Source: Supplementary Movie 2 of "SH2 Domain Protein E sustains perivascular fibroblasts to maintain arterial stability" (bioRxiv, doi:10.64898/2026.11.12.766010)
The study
The authors compare living zebrafish embryos with and without a working she gene, which encodes SH2 domain protein E, an adaptor protein inside endothelial cells. They ask what She does for the structure and mechanics of the main trunk artery and its surroundings.

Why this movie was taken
It shows live trunk vessels as the heart beats. Left panel: wild-type sibling (she+/+). Right panel: homozygous mutant (she-/-). Both are at 3.5 days post-fertilization and carry Tg(kdrl:GFP), which labels vascular endothelial cells green. Labels mark the dorsal aorta (DA) and the posterior cardinal vein (PCV). Methods describe a single confocal optical plane through the DA, 20x objective with 4x zoom, resonant scanner. Frames are 68 ms apart for about 10.5 s, played at 7 frames per second. No clock or scale bar is visible in the frames supplied. In the last frame the right panel is black except for its labels; the reason is not stated.

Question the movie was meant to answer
How does the wall of the dorsal aorta move over the cardiac cycle in each genotype?

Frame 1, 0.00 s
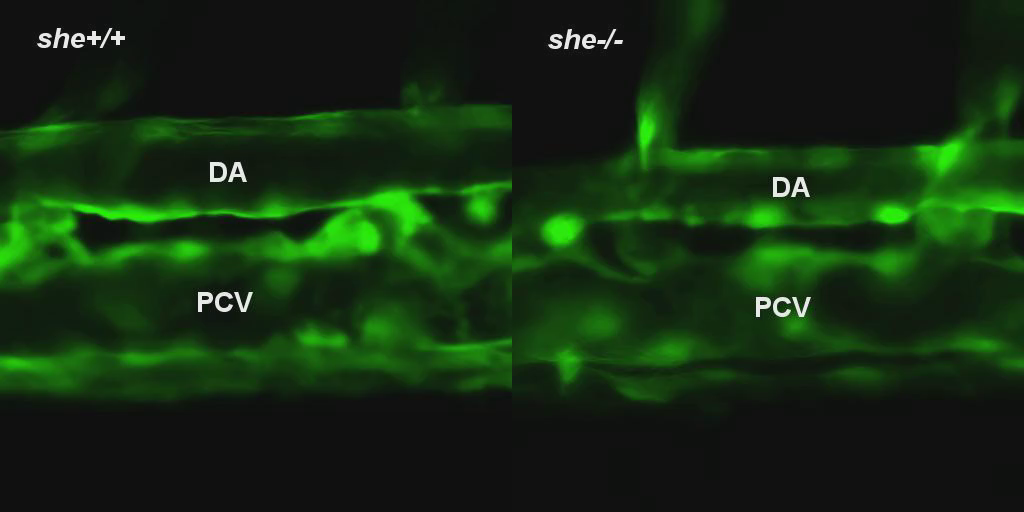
The dorsal aorta carries blood from the heart down the trunk, and the posterior cardinal vein beneath it returns it. The kdrl:GFP reporter marks the endothelium lining both vessels, while blood, matrix and any mural cells remain mostly dark. In zebrafish generally, each ventricular ejection sends a pressure pulse that stretches the aortic wall, which then recoils. How far it moves depends on pulse pressure, vessel radius and wall stiffness, set by endothelial junctions and cytoskeleton, matrix, and mural cells, which appear first beneath the aorta and are still spreading over it at this age [PMC8537713]. The movie asks whether losing She, an endothelial adaptor, changes that movement. Larval hearts typically beat two to three times per second, so 68 ms sampling should give several frames per beat.

Both embryos have formed a separate artery and vein, with intersegmental vessels rising from the level of the aortic roof, so She is not essential for this basic layout. The mutant aorta is narrower here, about three-quarters of the sibling's width from wall to wall. Its floor is studded with bright, rounded cell bodies, where the sibling's is a more continuous line; these could be thick endothelial cell bodies or, possibly, blood-forming cells leaving the floor. A single frame cannot separate a constitutively narrow artery from a different cardiac phase or an off-centre optical plane, and it says nothing yet about stiffness.

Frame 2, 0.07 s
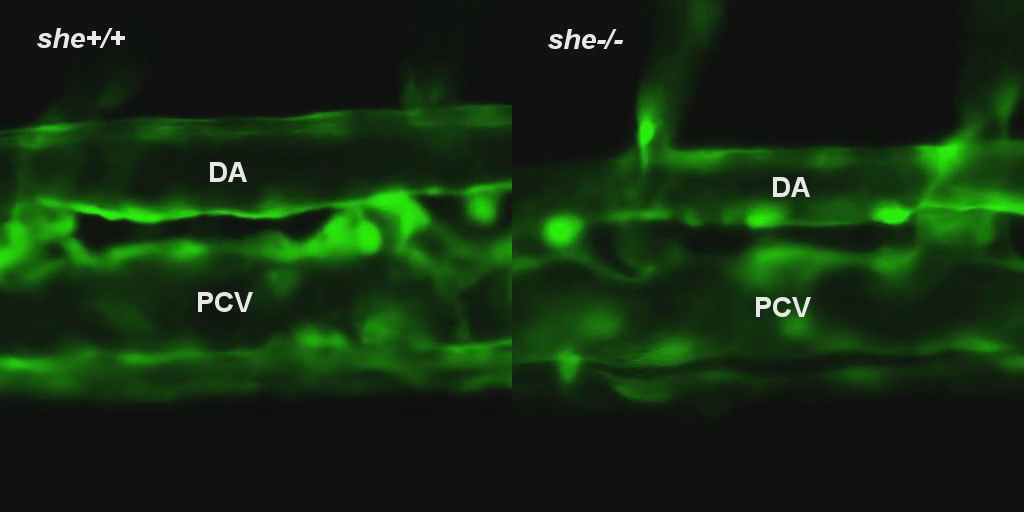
The sibling's aorta begins to fill with a pulse while the mutant's stays at its narrow point. Over this 68 ms step the sibling's floor endothelium moves down, away from the roof, by a little under 1% of the vessel's calibre, and the roof holds. The step is small but occurs along the whole floor, so it looks like stretch by arriving blood. In the mutant, roof and floor keep their separation to within measurement noise. The two hearts are therefore at different points of their cycles, and this single step says nothing about which wall is stiffer.

The rounded kdrl:GFP-positive cells along the mutant aortic floor, and those between artery and vein in the sibling, stay put. Arterial flow would normally sweep a free cell well along the vessel in this time, so the mutant floor cells are probably anchored in or against the wall. That still does not separate thick endothelial bodies from blood-forming cells yet to detach.

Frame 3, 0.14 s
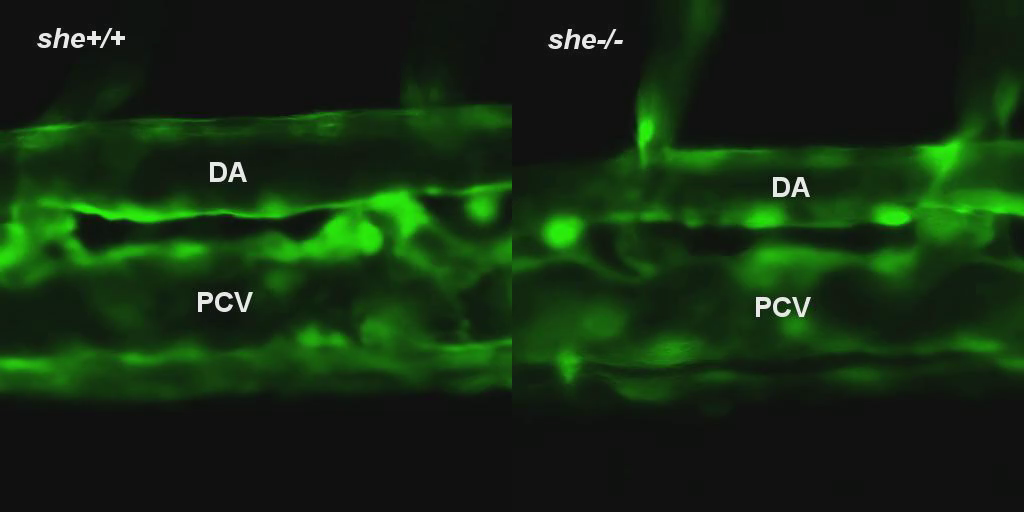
The mutant's aorta now distends. Its floor endothelium drops about 2% of the vessel's calibre within one 68 ms step while its roof stays where it was, so this is widening of the lumen and not a shift of the whole artery. The roof lies close against the notochord in zebrafish, which probably holds it, leaving the softer tissue on the venous side to give way. The roof and floor of the vein beneath move the same way by smaller amounts, as if the swelling artery were pushing on it. The sibling's floor stays at the lowered position it reached in the previous step, so its aorta is near the top of its pulse.

Fine texture in the sibling's roof endothelium changes without the roof moving, so it is probably flicker and not wall motion.

The rounded cells on the mutant floor move down together with the floor, which fits cells built into the wall.

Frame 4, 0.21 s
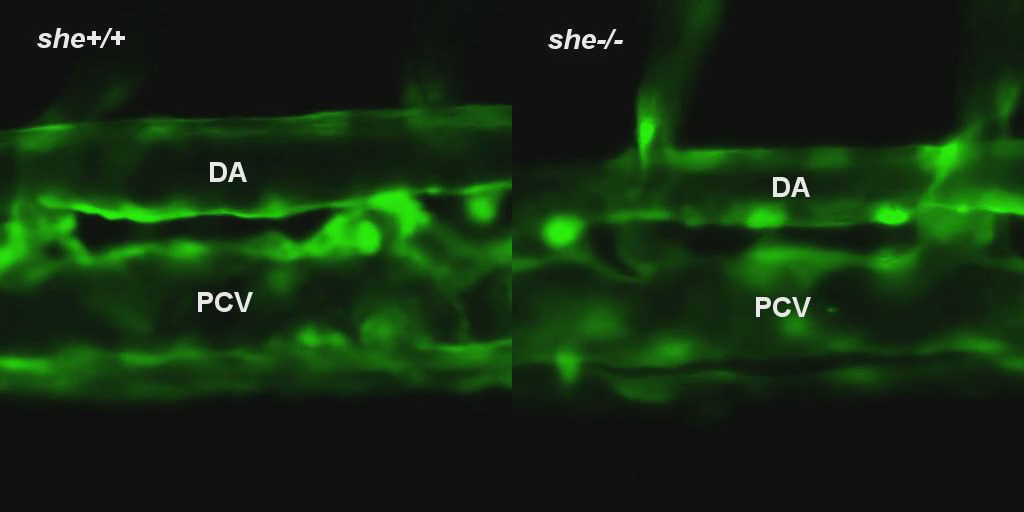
Both aortas are now recoiling. In each embryo the floor endothelium springs back toward a nearly still roof, giving up roughly half of its pulse in this one step. Recoil this soon after distension is what an elastic wall does as pressure falls between heartbeats. The mutant's roof did not travel with its floor in either direction, so both the widening and the narrowing belong to the artery itself and not to drift of the embryo.

The rounded cells on the mutant floor rise with the wall, again behaving as part of it, although their identity is unresolved. The strand beside the mutant's intersegmental vessel base looks sharper than a moment ago, but its contrast fluctuates without any matching wall movement. A faint speck shows for this frame alone in the mutant's vein; it could be a passing labelled cell or fragment, but one frame cannot show it moving.

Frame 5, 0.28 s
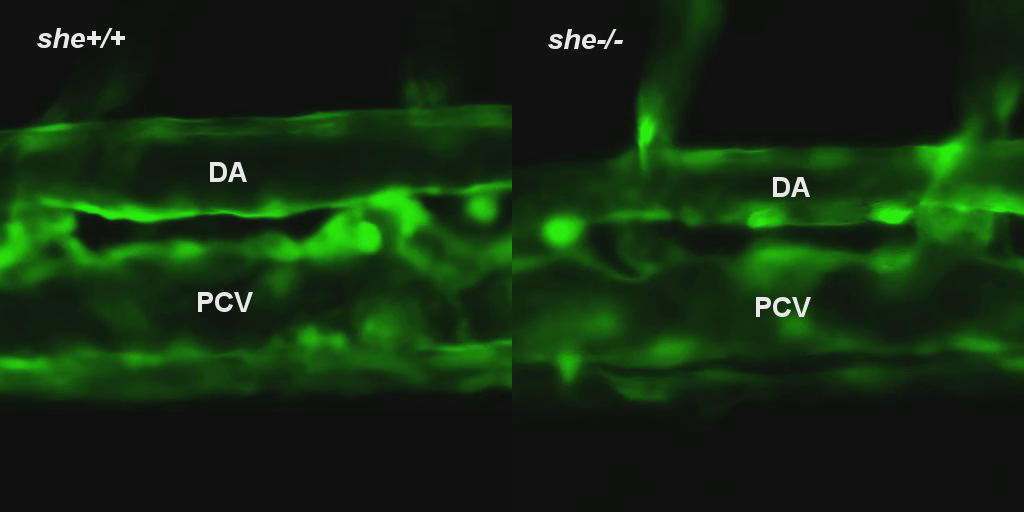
Both walls go on recoiling, and the shape of the arterial pulse can be read for the first time. In the mutant the floor endothelium dropped within one frame and has taken two more to return almost to its starting level, so one beat is nearly over in about 0.3 s. In the sibling the floor also moved out fast and is coming back more slowly, having passed its mid-position without yet reaching its narrow point. A quick outward step and a slow return are expected when the ventricle ejects briefly and the stretched wall then recoils against draining blood. The mutant's heart is apparently beating faster than the sibling's.

The vein's walls in the mutant return as the artery narrows, which supports the idea that arterial swelling pushes on the vein.

The rounded mutant floor cells follow the wall in and out without sliding along it, which strengthens anchorage but not identity.

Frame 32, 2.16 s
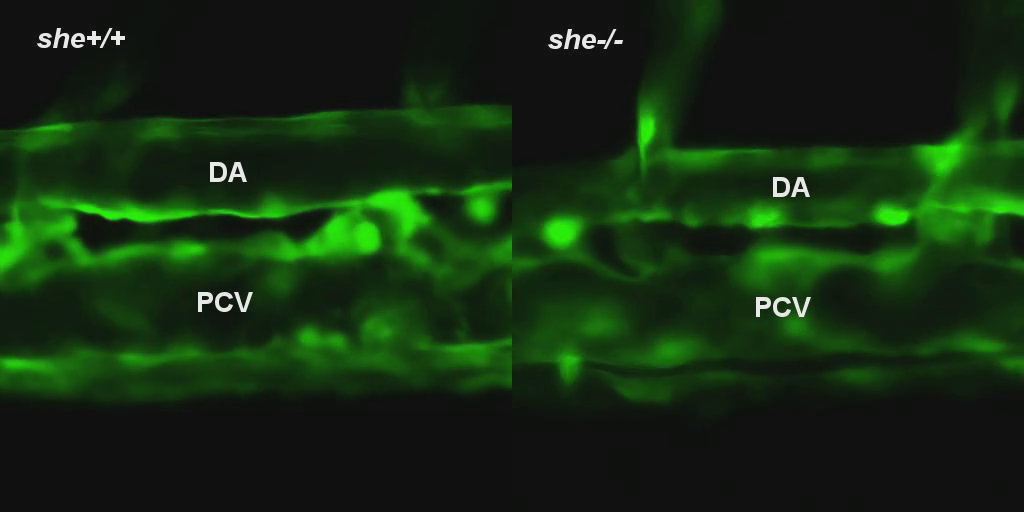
Both aortas pulse with every heartbeat, and the rhythms differ. Since 0.28 s the sibling's floor endothelium has swung out and back through about four beats, roughly two per second, and the mutant's through about seven, roughly 3.4 per second if both recordings share the same frame interval. The last frames show each in action: the sibling's floor leaves its narrow point, peaks at 2.02 s and begins to recoil, while the mutant's recoils to a minimum at 2.09 s and is pushed out again at 2.16 s. The roof barely moves in either embryo, so almost all of the distension is carried by the floor. Each stretch is only about one to a few percent of calibre and is fully recovered, as in an elastic wall.

The mutant aorta is narrower throughout the beat, so cardiac phase does not explain the difference; an off-centre optical plane remains possible.

The rounded mutant floor cells ride with the wall. In zebrafish, release of blood-forming cells from this floor peaks at about 42 to 52 hours [PMC8085226], so at 3.5 days they are more probably thick endothelial bodies, though this is not shown.

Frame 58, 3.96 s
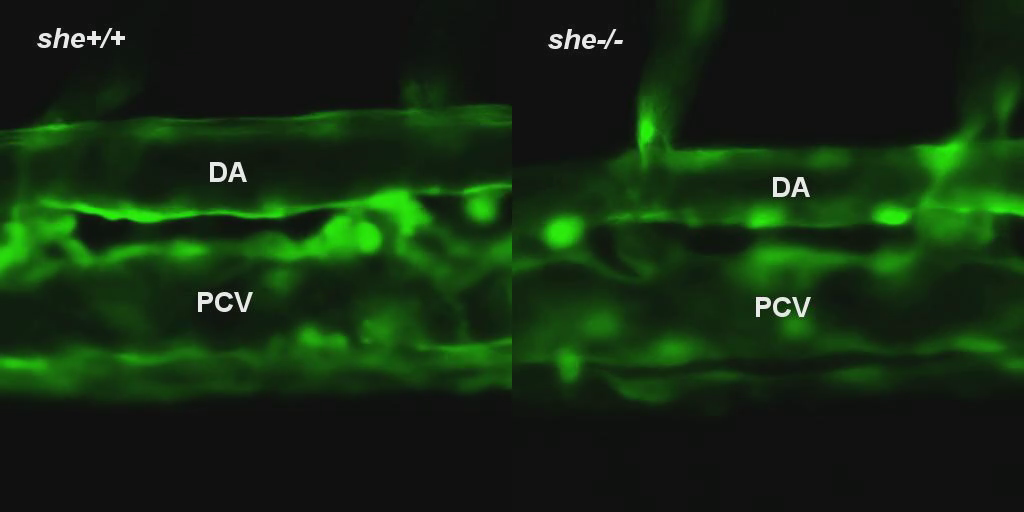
Circulation becomes directly visible in the sibling. A small round kdrl:GFP-positive cell enters the posterior cardinal vein at 2.92 s and is carried along its lumen, leaving view at about 3.34 s. It covers nearly one aortic width per frame, around a dozen aortic widths per second. It speeds up by about half just after the aortic wall distends and slows again as the wall recoils, so venous return probably still carries some of the heartbeat, although a change of streamline could contribute. It is probably a blood cell that inherited GFP from blood-forming endothelium, or one making the reporter itself. Wall cells do not travel like this.

Meanwhile the sibling's aorta completes about three beats and the mutant's about six. By chance both floors reach their narrow point together at 3.82 s and both have been pushed out again by 3.96 s. The average calibre of neither has shifted, so the artery is stretching and recoiling around a fixed set point.

The rounded mutant floor cells stay in the wall and pulse with it.

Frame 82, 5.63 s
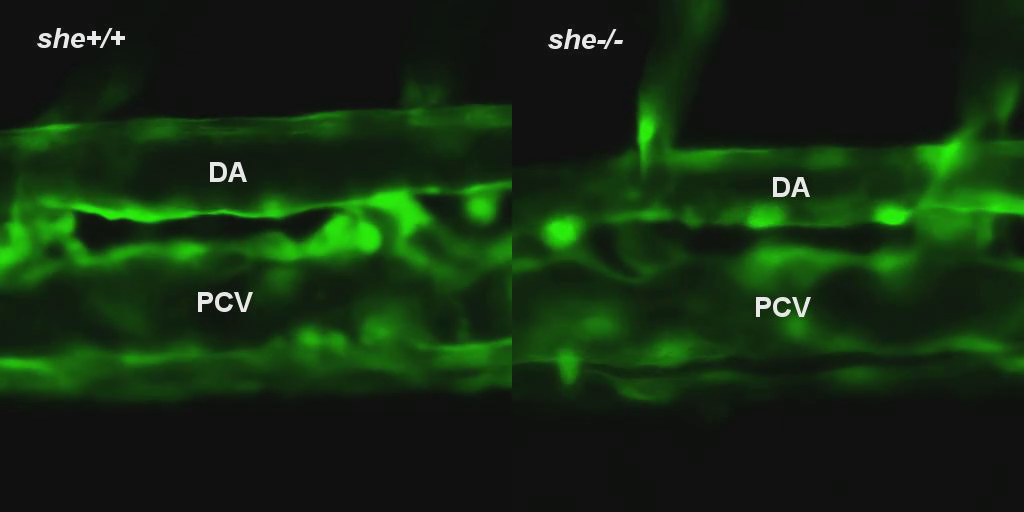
The two arteries pulse independently, which confirms that the motion comes from each embryo's own heart. Since 3.96 s the sibling has made about four beats and the mutant about five. Around 5.4 to 5.6 s they are out of step: the sibling's floor endothelium is pushed out and starts to recoil while the mutant's falls back to its narrow point and is then driven out again by 5.63 s. Stage drift or compression would have moved both together and would not have spared the roofs.

Where intersegmental vessels meet the mutant's aortic roof, the endothelium flickers in texture, but its brightness does not keep time with the heartbeat, so I would not read it as a pulse tugging on the junction. The wall that moves with the beat is the floor, including its stretch below these junctions. The strand from intersegmental base to floor is fainter at its lower end, again without following the beat. The rounded floor cells keep their places along the wall.

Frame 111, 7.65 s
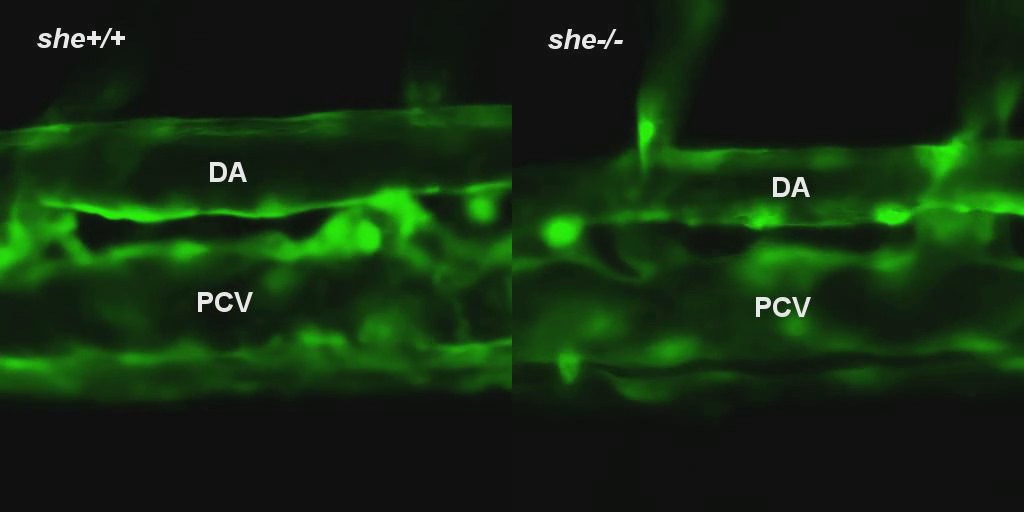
With many beats recorded, the two walls can be compared. Since 5.63 s the sibling's aorta has pulsed about four times and the mutant's about seven, each with the same quick distension and slower recoil. The sibling widens by about 0.7 to 1.1% of its calibre along most of its length and by a little over 2% near one end. The mutant widens by about 1.4 to 2.9%. Relative to its width the mutant's artery therefore moves more at most places, although the ranges overlap, and with only four frames per beat its true peaks may be clipped.

This is larger motion, not yet a softer wall. At equal pressure a narrower tube puts less tension on its wall, which would make it stretch less, so the narrow calibre alone does not explain the larger pulse. A more compliant wall, a stronger pressure pulse, or looser tissue beneath the floor could each do so. Pulse pressure and wall thickness would be needed to separate them.

The mutant's rounded floor cells and the sibling's cells between artery and vein move slightly with the floor and keep their places along it.

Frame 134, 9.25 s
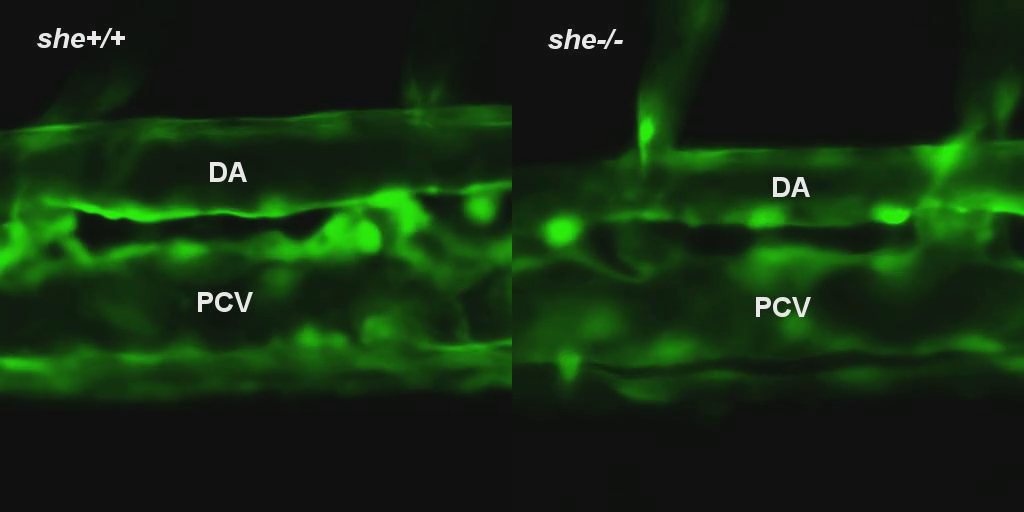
A labelled cell now shows blood draining in the mutant. At 8.41 s a faint round kdrl:GFP-positive body appears at an intersegmental vessel base, at 8.48 s it lies level with the aortic floor, and at 8.55 s it is sharp and inside the posterior cardinal vein, after which it leaves the plane. Moving from intersegmental vessel to vein in two frames, it was probably carried through an intersegmental vein that passes beside the aorta, as about half of these vessels do in zebrafish once they connect to the vein [PMC6737902]. The nearby strand that seemed to bridge roof and floor may be the wall of such a vessel rather than something inside the aortic lumen. The mutant's venous circulation is therefore running.

The sibling's aorta has made about three beats since 7.65 s and the mutant's about six. In the last 0.28 s the sibling's floor recoils steadily, while the mutant's reaches its narrow point, is pushed out again and starts back. Mean calibre is unchanged in both, and the mutant's remains about three-quarters of the sibling's, assuming equal magnification.

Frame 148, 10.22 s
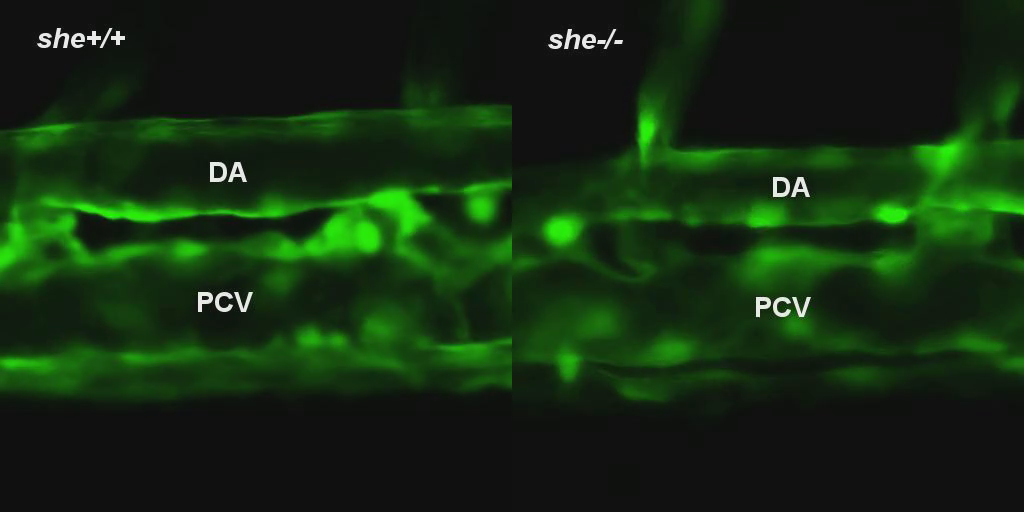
Both arteries finish another second at the mean calibre they started with, after about two more beats in the sibling and three in the mutant. In the last 0.28 s the sibling's floor endothelium makes one long, smooth recoil from its distended to its narrow position, the slow phase of its pulse. Over the same time the mutant's is pushed out within a single frame and recoils almost completely, so its shorter cycle leaves much less time for the wall to fall back. The roofs stay almost still.

No stretch builds up from beat to beat in either wall, so each pulse is recovered elastically and neither vessel dilates or constricts over ten seconds. The mutant's larger relative swing does not by itself report stiffness, because She loss could also change the heartbeat or downstream resistance.

The mutant's rounded floor cells and the sibling's cells between artery and vein keep their places while riding on the moving floor. With blood cells seen travelling in both embryos' veins, loose cells would not be expected to stay there.

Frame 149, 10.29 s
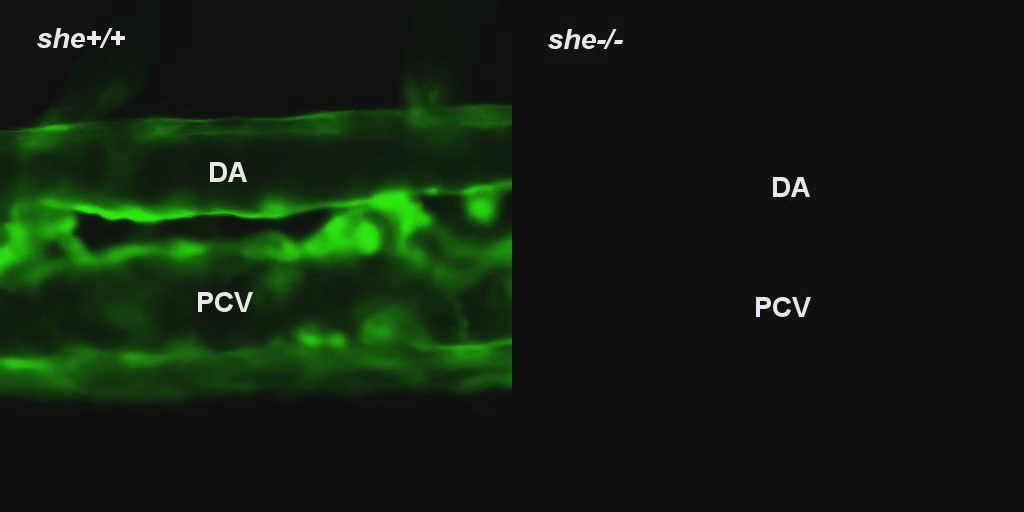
A new pulse reaches the sibling's aorta. After the slow recoil that ended at 10.22 s, its floor endothelium moves sharply away from the roof within this single 68 ms step, by a little over 1% of the local calibre where it swings most, while the roof and the cells between artery and vein keep their places along the vessel. This is the fast, ejection-driven part of the cycle.

The mutant gives no information here. Its kdrl:GFP signal vanishes from artery, vein and intersegmental vessels at once, within one frame. Endothelial cells could not lose a stable protein like GFP that fast, and cardiac arrest or vessel collapse would leave the labelled walls visible. Its wall was pulsing normally for this recording up to 10.22 s, so the mutant recording most likely just ended sooner.

The mutant's record still holds about 35 beats against about 22 in the sibling, enough to compare wall motion in this pair, but one embryo of each genotype cannot show what losing She does in general.

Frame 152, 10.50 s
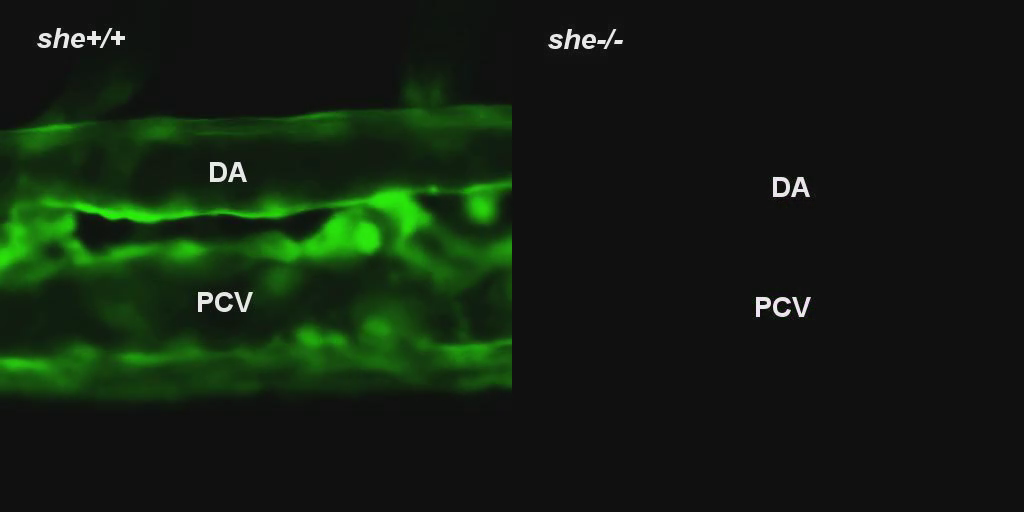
The sibling's aorta runs through the top of one more pulse. Its floor endothelium reaches its widest position at 10.36 s, is already coming back at 10.43 s and has recoiled past its mid-position by 10.50 s, while the roof hardly moves. This is the same quick stretch and slower elastic return as in its earlier beats.

The vein's floor follows: it shifts down from 10.29 to 10.43 s, peaking about one frame after the aorta, and returns by 10.50 s. It does this with every sibling beat, by less than the aortic floor moves, so the vein is probably displaced by the swelling artery or receives a delayed pressure pulse of its own. The softening of labelled cell bodies along the venous floor is probably flicker.

The mutant signal stays absent, which fits a recording that ended earlier. The movie closes with a sibling aorta that still pulses around an unchanged mean calibre.

